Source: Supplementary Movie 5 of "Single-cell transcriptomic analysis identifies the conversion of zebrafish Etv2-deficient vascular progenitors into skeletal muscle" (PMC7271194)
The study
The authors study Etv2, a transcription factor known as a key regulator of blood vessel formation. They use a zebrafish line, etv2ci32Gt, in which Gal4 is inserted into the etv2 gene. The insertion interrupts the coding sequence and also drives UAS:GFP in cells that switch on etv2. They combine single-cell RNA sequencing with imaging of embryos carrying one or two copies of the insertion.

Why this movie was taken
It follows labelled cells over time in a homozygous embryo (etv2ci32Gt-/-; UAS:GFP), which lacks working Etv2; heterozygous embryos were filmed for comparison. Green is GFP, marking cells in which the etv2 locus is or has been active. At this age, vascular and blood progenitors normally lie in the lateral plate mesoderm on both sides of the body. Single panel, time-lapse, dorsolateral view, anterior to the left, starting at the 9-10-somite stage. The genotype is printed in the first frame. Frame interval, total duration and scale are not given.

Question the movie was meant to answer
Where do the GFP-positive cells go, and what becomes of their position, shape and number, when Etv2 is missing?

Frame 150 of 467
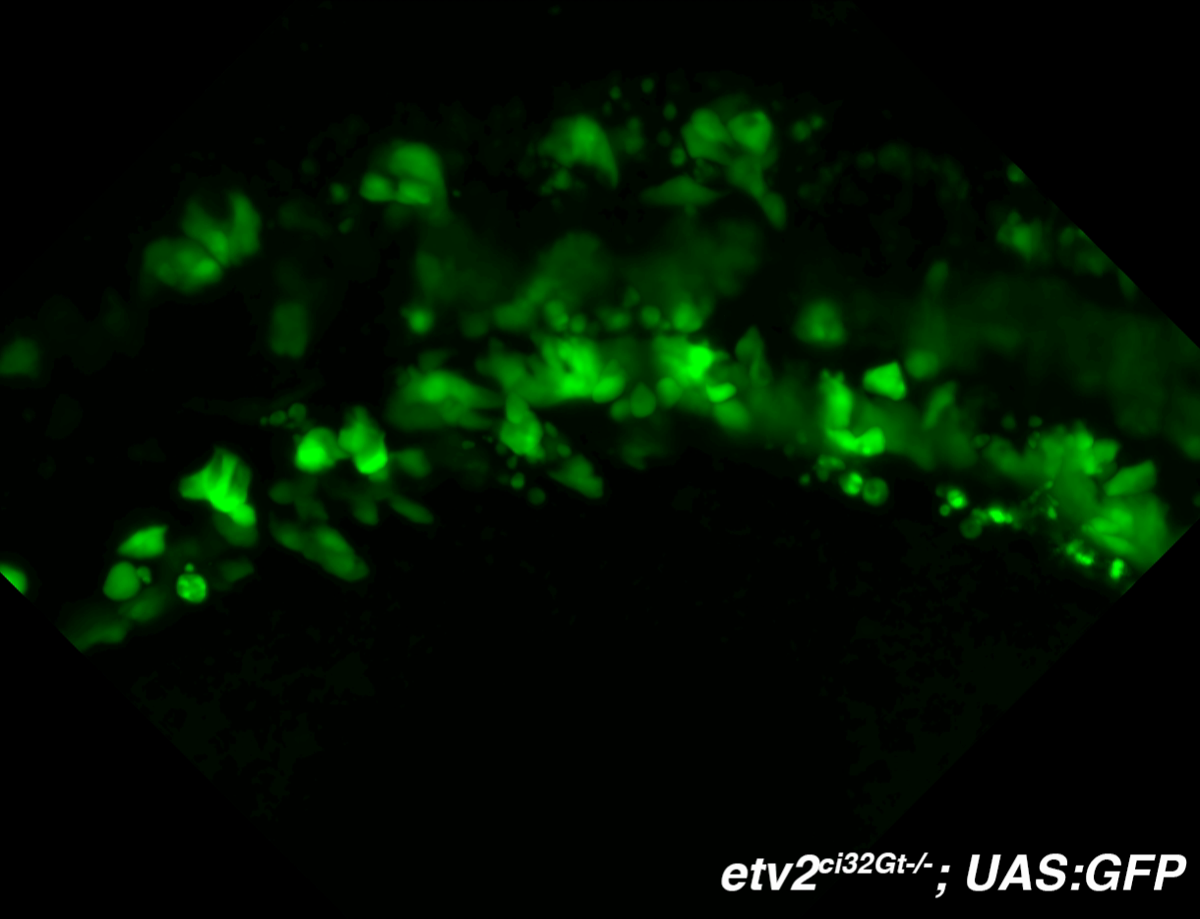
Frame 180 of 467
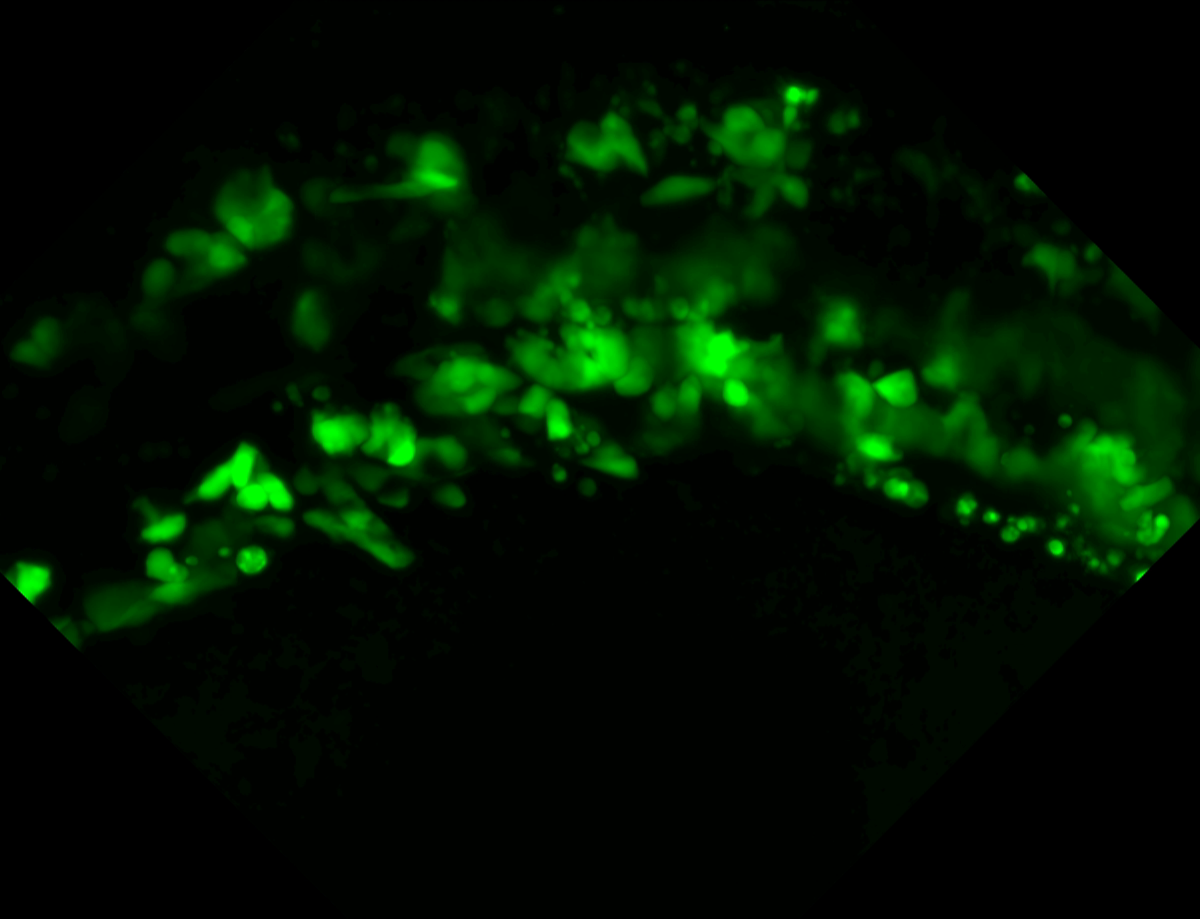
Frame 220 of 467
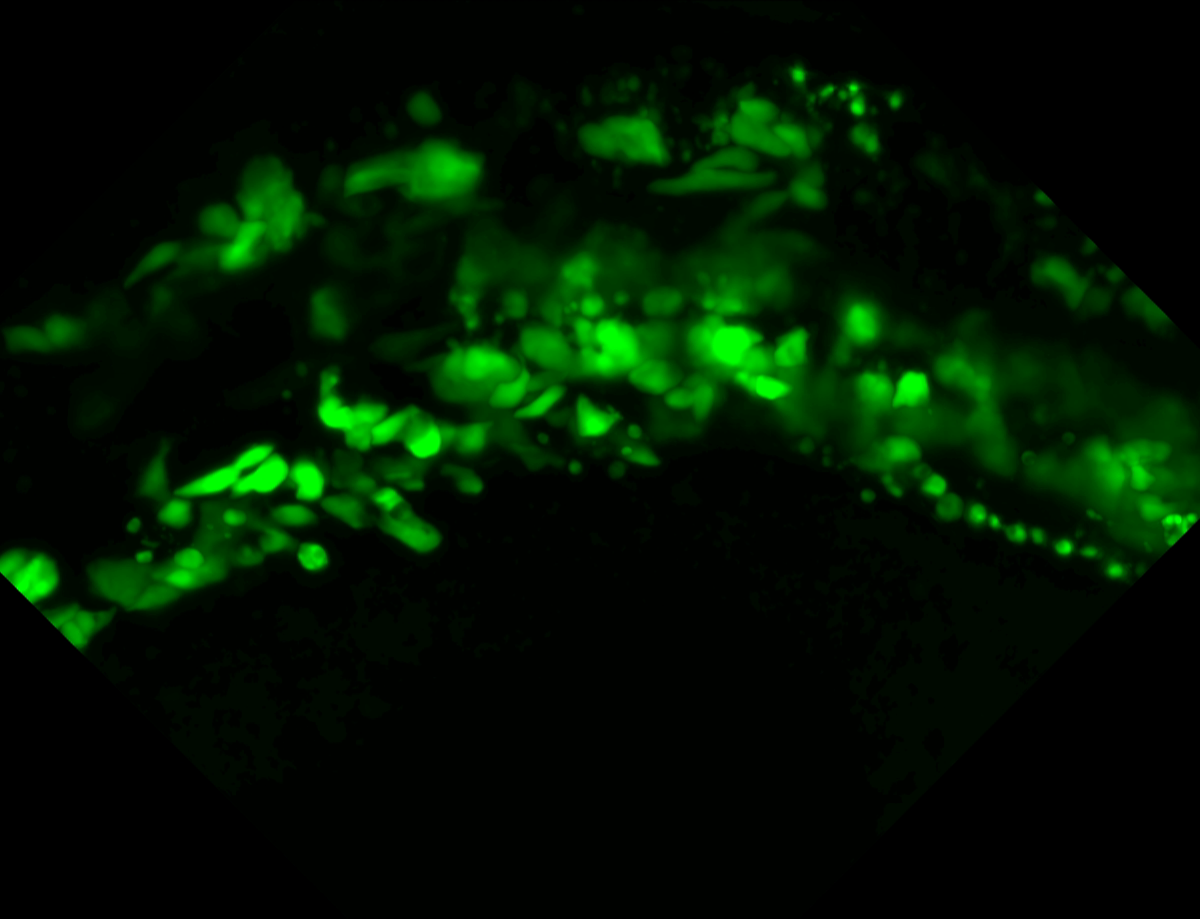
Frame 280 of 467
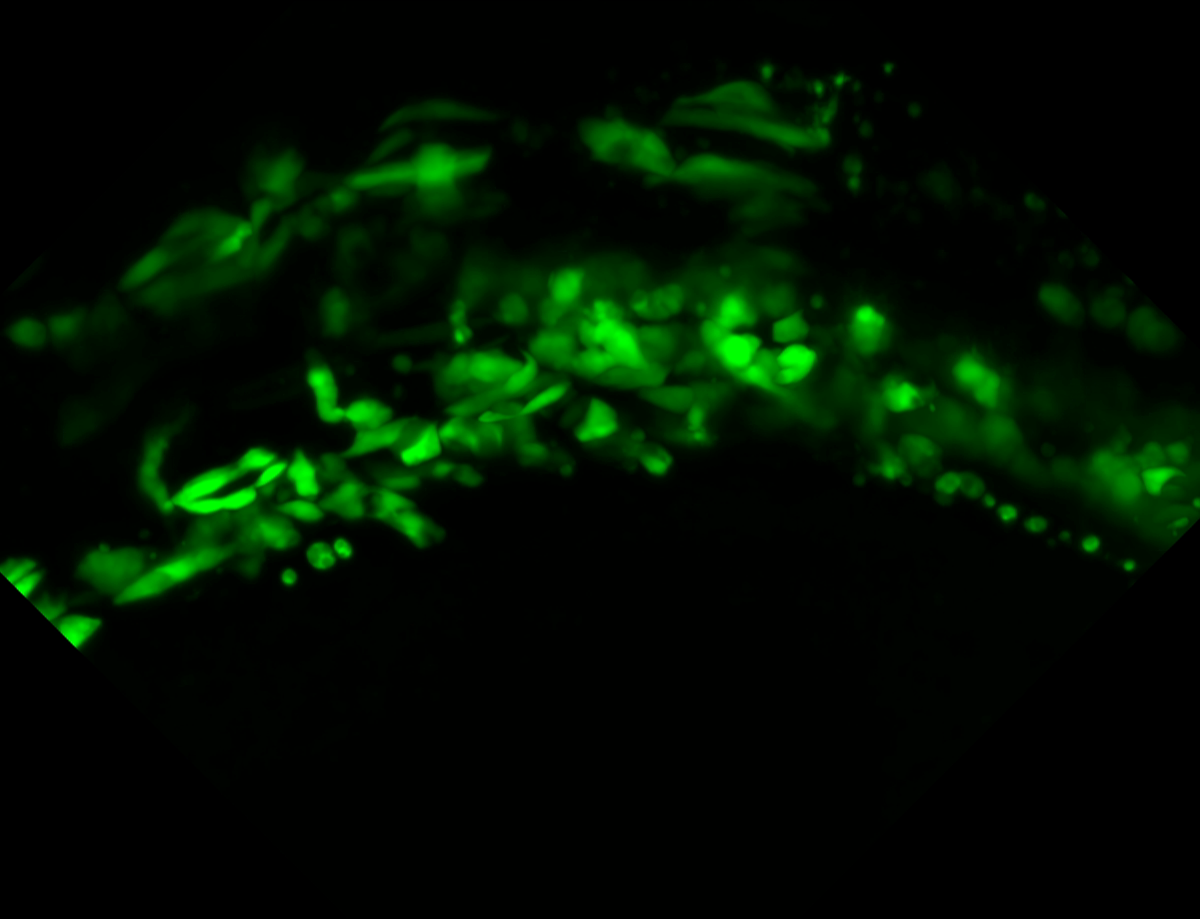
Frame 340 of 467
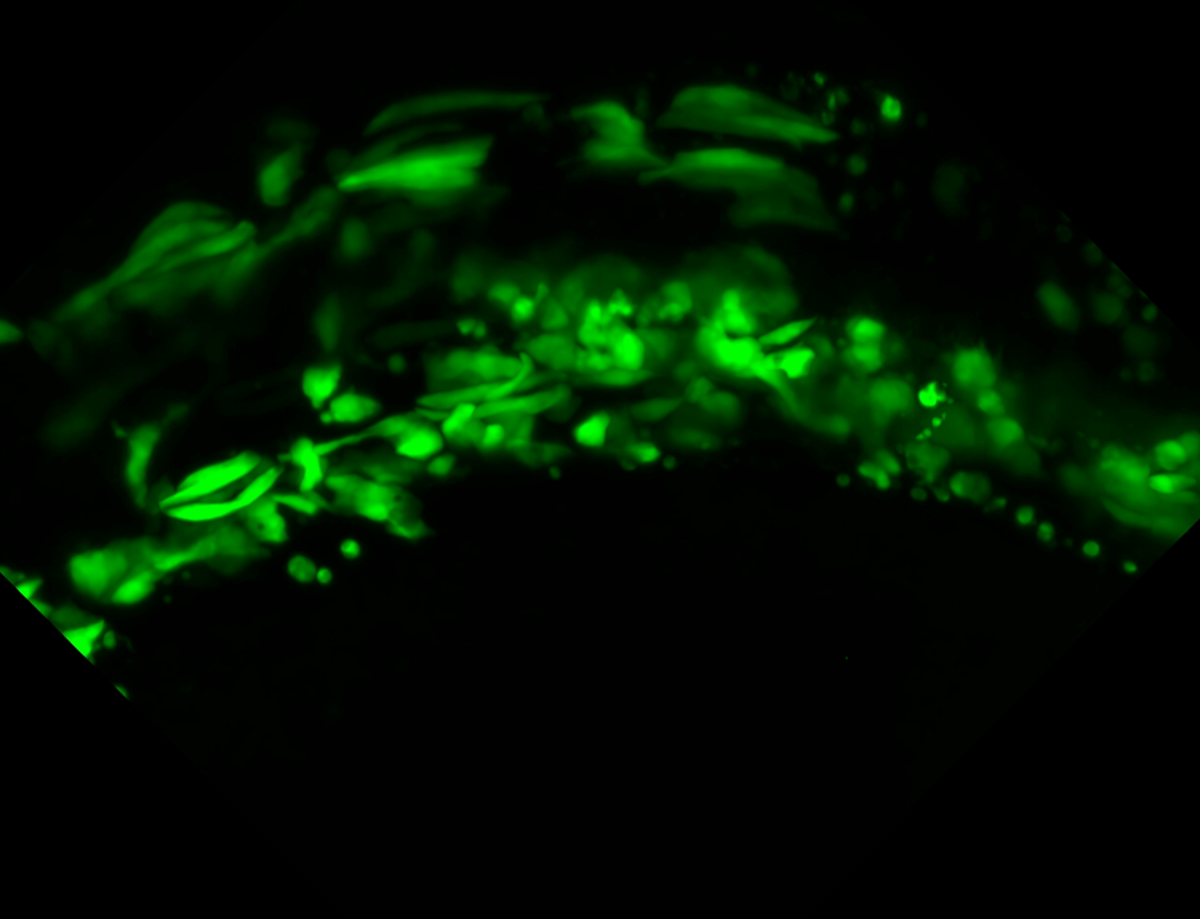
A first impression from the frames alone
Cells from the etv2-on population become stacked, axis-aligned, muscle-like fibres. Seen: irregular clumped cells first form spindles (about 145-220). They then become thick, tapered, parallel cells in separate groups of similar length with oblique posterior ends (302-460), and change little after about 400. No cord or tube forms there. Known: early zebrafish muscle fibres span one somite and stop at its oblique boundaries, and forced Etv2 can turn fast muscle into endothelium [PMC3708712]. Inference: without Etv2, some cells with an active etv2 locus take or keep a skeletal muscle fate, so Etv2 may repress myogenesis as well as promote vessels. The earlier notes report a few fibres in the heterozygote, so this may be an enlarged outcome rather than a new one.

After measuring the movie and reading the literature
Would-be vessel cells become muscle without Etv2
In a zebrafish embryo lacking the vessel-making factor Etv2, all four far-side clumps of cells marked by the etv2 gene that could be followed stretched into stacks of muscle-like fibres instead of vessels, which is the main result the source paper itself reports.

What this movie cannot test comes first: the filmed embryo carries no muscle stain, no somite marker and no single-cell label, so muscle identity, somite span and origin are inferred. What is seen is firm. On the far side of this mutant embryo, green clumps sit at regular intervals early in the film while fainter neighbours move toward the midline. All 4 clumps that I could follow end as stacks of tapered fibres along the body axis, several with oblique posterior ends. Spindles appear around frames 165-185. A score for alignment with the body axis stays near zero through time point 15, then climbs to 0.77 and levels off near frame 400; a neighbouring mass of rounded cells stays at or below 0.16. The film has only 47 separate time points and one brightness step at frame 236; neither explains a steady change of shape. Long fibres measure about 75 um by the paper's scale bar, roughly one somite (inference).

The one other mutant embryo does the same, and its close-up follows one cell from the lateral plate until it elongates. Both heterozygous embryos build an axial cord with sprouts, yet still make a few fibres, and in one of them these are nearly as well aligned as in mutants (0.63 against 0.74). Shape is thus not mutant-specific. The excess in number is the paper's count, 10 mutants against 8 heterozygotes, not mine.

In siblings, the paper shows overlap with fast-muscle staining in 10/10 embryos, overlap with a muscle actin reporter, support from a second allele and a second reporter, and lower early muscle genes after forced Etv2. Repression by Etv2 rests on that, not on this movie; scl RNA failed to reduce the fibres.

All of this is the paper's headline. Supplementary Fig. 13 takes panels from this movie and labels these fibres myocytes. Most checks the first reader proposed were done on siblings; I found no photoconversion.

The origin of the far-strip clumps stays open. The paper argues for the lateral plate, but its Fig. 5 finds green cells with myod at the somite edge at 8-10 somites in 11/11 heterozygotes, and later work describes rare etv2-positive somite cells and precursors of both muscle and endothelium. An apparent delay in heterozygotes held in one pair of movies and failed in the other, so it is not claimed. Verdict: true, explained, and already in the source paper.

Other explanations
(1) Origin: the far-strip clumps are etv2-on cells already in or committed to the somite, rather than lateral plate cells that switch. For: the clumps sit at regular intervals, apart from the medially moving cells, from early in the film, and similar ones exist in heterozygous Movie 2; Fig. 5 shows GFP+/myod+ cells at the posterior somite edge at 8-10 somites in 11/11 heterozygous embryos, i.e. before or as filming begins; PMC10495111 reports rare etv2+/pax3a+ somite cells. Against: Movie 4's one cell starts in the lateral plate, and the Fig. 5 cells adjoin the lateral plate. About 30% for most of these clumps; not decidable here. (2) Reporter misexpression in ordinary muscle: about 4%; opposed by the etv2:mCherry line, the ci33 allele and etv2y11 embryos. (3) Elongated endothelial or mesenchymal cells: about 3%; opposed by sibling staining and no cord. (4) Artefact of repeated frames, brightness step or drift: under 2%; the score rises on both sides of the step and the medial control stays low.

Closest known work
Nearest is PMC7271194 (source, opened): same movie, cells and conclusion; left as new, only my alignment curve, which is a measurement and not a finding. PMC3708712 (opened, passages): the reverse, forced Etv2 turns fast muscle into endothelium; not loss of Etv2. PMC10495111 (opened, passages): rare etv2+/pax3a+ somite cells, bipotent muscle/endothelial progenitors, raised myod and myogenin in npas4l mutants; differs in gene, and the passages I read do not film etv2-mutant cells becoming fibres. PMC6299140 (abstract in search only): loss of SCL expands cardiac/paraxial cells in blood specification; related principle.

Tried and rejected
Earlier elongation in mutants: far-strip score passes 0.2 at about time point 23-24 in mutant Movie 5 but about 43-44 in heterozygous Movie 2. Rejected: in the lateral pair, heterozygous Movie 1 and mutant Movie 3 rise together (both 0.48 at frame 37 and 0.63 at frame 41), and Movie 2 has faint fibres by frame 28. Alignment as a mutant-specific trait: rejected by Movie 1. Some scores are unreliable: 0.65 in the first Movie 3 frame comes from an almost empty region, and Movie 1 falls to 0.30 at frame 49, where sprouting vessels are present. Automated fibre counts: stacks merge (one object 261 px long), so shape only. Conflict with the paper's 14-18-somite timing: dropped, exact interval and filming temperature not established.

